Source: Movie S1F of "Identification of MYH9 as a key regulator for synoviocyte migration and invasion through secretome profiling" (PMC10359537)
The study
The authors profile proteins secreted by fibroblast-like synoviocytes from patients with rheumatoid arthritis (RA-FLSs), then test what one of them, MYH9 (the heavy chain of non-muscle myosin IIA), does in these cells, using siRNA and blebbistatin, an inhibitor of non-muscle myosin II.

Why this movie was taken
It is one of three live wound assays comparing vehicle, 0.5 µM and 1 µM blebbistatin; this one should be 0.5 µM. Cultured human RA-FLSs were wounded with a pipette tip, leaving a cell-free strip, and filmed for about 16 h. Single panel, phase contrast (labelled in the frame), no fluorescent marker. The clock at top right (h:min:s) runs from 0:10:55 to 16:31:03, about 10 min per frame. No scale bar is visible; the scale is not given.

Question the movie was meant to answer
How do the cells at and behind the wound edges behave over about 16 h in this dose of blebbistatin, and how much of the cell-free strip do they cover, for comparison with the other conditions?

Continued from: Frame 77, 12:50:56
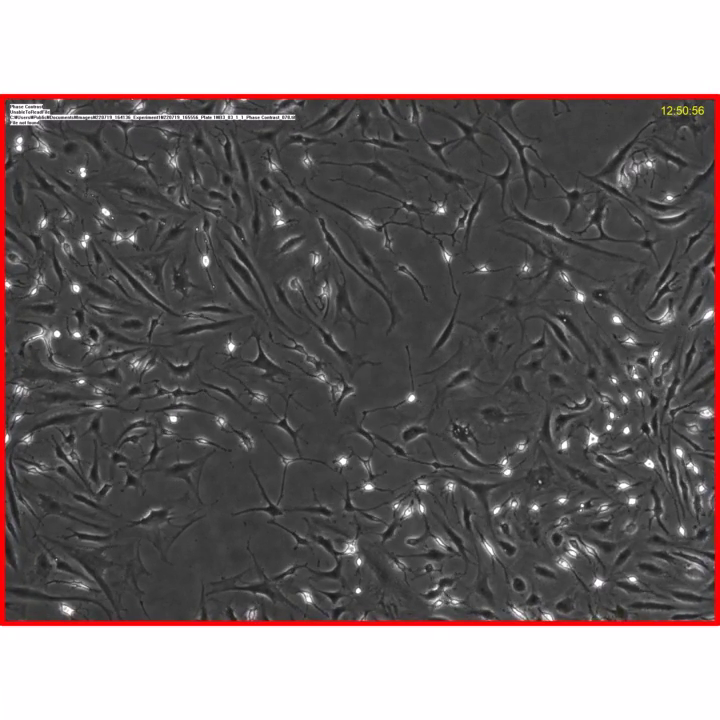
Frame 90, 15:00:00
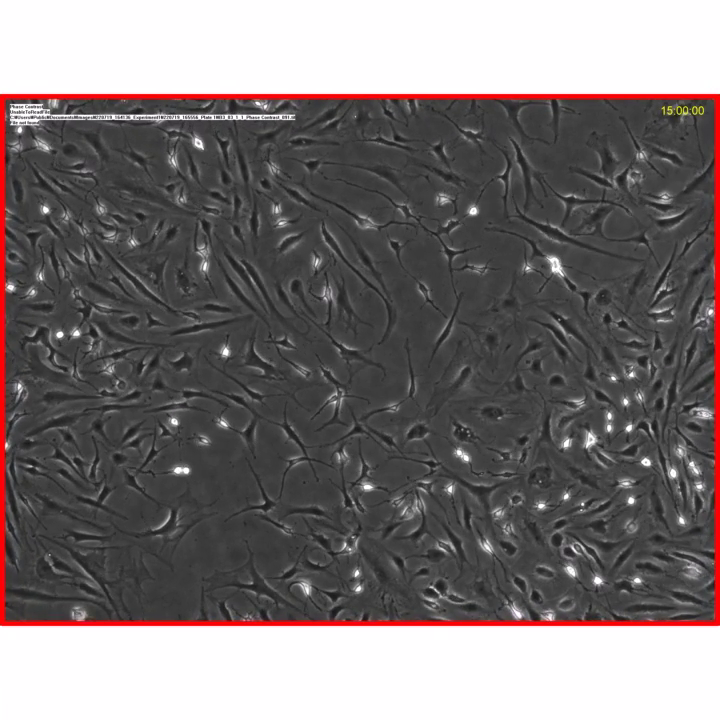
The lagging synoviocyte layer now recovers more broadly. Many of its bright, star-shaped bodies near the margin flatten into dark, multi-armed cells, though a deep cluster stays compact. Rebuilt adhesions and actin-driven spreading probably explain this. Vehicle layers have recovered further by now, so a slightly slower recovery under drug is possible, but one field per condition cannot show it.

Division continues more sparsely. The three-armed pioneer that was compact at 12:50 splits into a touching pair at about 13:00, confirming pre-mitotic rounding; its daughters spread along the mother's two long arms and lie well apart by 15:00. By contrast, the compact neighbour from 9:41 respreads by about 14:00 as one cell. On the lagging side, one bright cell is a pair by about 13:20 and its daughters are flat by 14:21. On each margin another cell is rounded by 14:21 and lies as a touching pair at 15:00, again implying enough myosin II activity for furrowing. A large, spread edge cell and a cell in the gap also brighten and compact, with no division yet visible.

Respread cells and their arms now bridge the middle of the strip. Coverage, about 63%, grows mainly by local spreading and added daughters, and the lower strip remains the most open.

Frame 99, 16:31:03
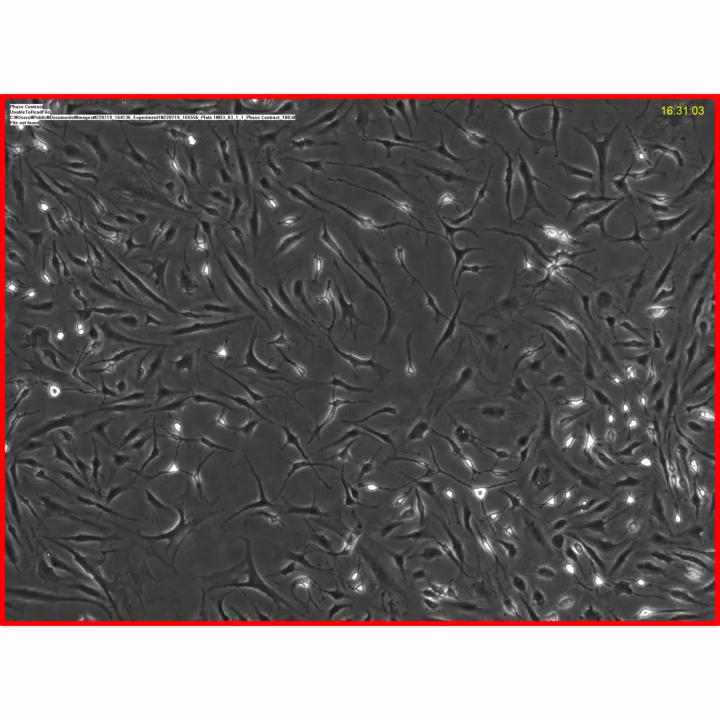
The wound-edge synoviocytes still cycle through rounding, division and respreading as the movie ends. In the gap, the cell that had brightened by 15:00 is a pair at 15:10, and its daughters soon lengthen along one axis. On the lagging side, a long, spread spindle thickens by 15:10, is round by 15:30, stays round past 16:00 and lies as a two-lobed body at 16:11 that is already loosening by 16:31. Its bright neighbour appears two-lobed at 15:10 and is star-shaped with many arms by 15:30. The touching pairs on both margins separate and regrow processes, the lagging-side pair along a shared axis, while one daughter on the other side stays compact. Furrowing and respreading again suggest that useful myosin II activity remains. Other cells round or compact, one by 15:50 and another broad edge cell only at 16:31, without visible division.

Pioneers remodel their arms but barely move, and many deep lagging cells stay compact. After 16.5 h, cells and processes cover about 65% of the strip, against 72% in the vehicle field and 57% at 1 µM. The strips started wider in the treated fields, however, and the area covered is nearly equal in all three, so these fields show no clear slowing of entry by blebbistatin.

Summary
RA synoviocytes migrate by coupling actin-driven protrusion and integrin adhesion to myosin II contraction, which coordinates traction and rear release. At 0:10:55 both layers are mostly flat spindles beside an empty strip. By 0:50:59, fine protrusions enter the strip while many cells begin compacting. Phase-bright bodies with anchored, branched arms dominate the layer that changed first by 2:50:56, and compaction peaks around 3:20. Respreading starts near the edges around 5:21 and overtakes compaction in the other layer by 6:21; the first-compacted layer recovers later and incompletely. The vehicle and 1 µM movies show the same compaction, peaking at the same time, and the same recovery, so blebbistatin is not needed for this shape cycle. A first clear division appears at about 5:00; divisions become common from 6:41, recruit gap pioneers by 11:21 and continue to the end. Daughters often flatten quickly, so furrowing and adhesion remain functional. Cells enter the strip fastest in the first three hours, while the layers behind are compacting, then more slowly, forming a loose, branched network without a coherent front.

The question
Cells at and behind the edges compact, respread and divide, while edge cells enter mainly as multi-armed individuals. Counting fine processes, they cover about 26% of the strip at 2:50:56, 48% at 7:21:15, 57% at 11:21:02 and 65% at 16:31:03; a stricter outline gives about 50% at the end. Open pockets persist, the largest in the lower strip, so closure is substantial but incomplete. Final coverage is about 72% in the vehicle movie and 57% at 1 µM, an order that would fit a dose effect. The starting strips, however, were about 11% larger in area here and 25% larger at 1 µM than in vehicle, and the area actually covered is nearly identical in all three. One field per condition therefore cannot establish that blebbistatin slowed entry. Division confounds migration, the missing scale bar prevents a speed in micrometres, and assignment to 0.5 µM rests on file order.

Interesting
First, compaction is reversible, differs between the two layers and also occurs in vehicle. The control siRNA movie, a separate assay with IL-1β, shows no such mass compaction, so scratching alone does not always cause it. A medium or handling stress shared by these wells is a guess. Recovery is somewhat faster in the vehicle field, which could be a drug effect or field variation. Unwounded wells, medium-change controls and replicate fields, with live imaging of actin and paxillin, would test this.

Second, divisions become conspicuous as respreading starts, including among gap pioneers, and vehicle cells divide too. Recovered adhesion could permit cell-cycle progress, or wounding could stimulate it. Pair formation is clear in many cells, but a link to recovery is a guess. Tracking with a FUCCI cell-cycle reporter, with and without a proliferation block, would separate these possibilities and measure how much division contributes to coverage.

Third, pioneers hold several competing arms and mostly reshape in place, while several daughters lengthen along their mother's former axis. Persistent adhesions may guide spreading yet oppose net travel. I am moderately confident in the pattern, less so in the mechanism. Traction-force and adhesion imaging, plus laser cutting of single arms, could test it.

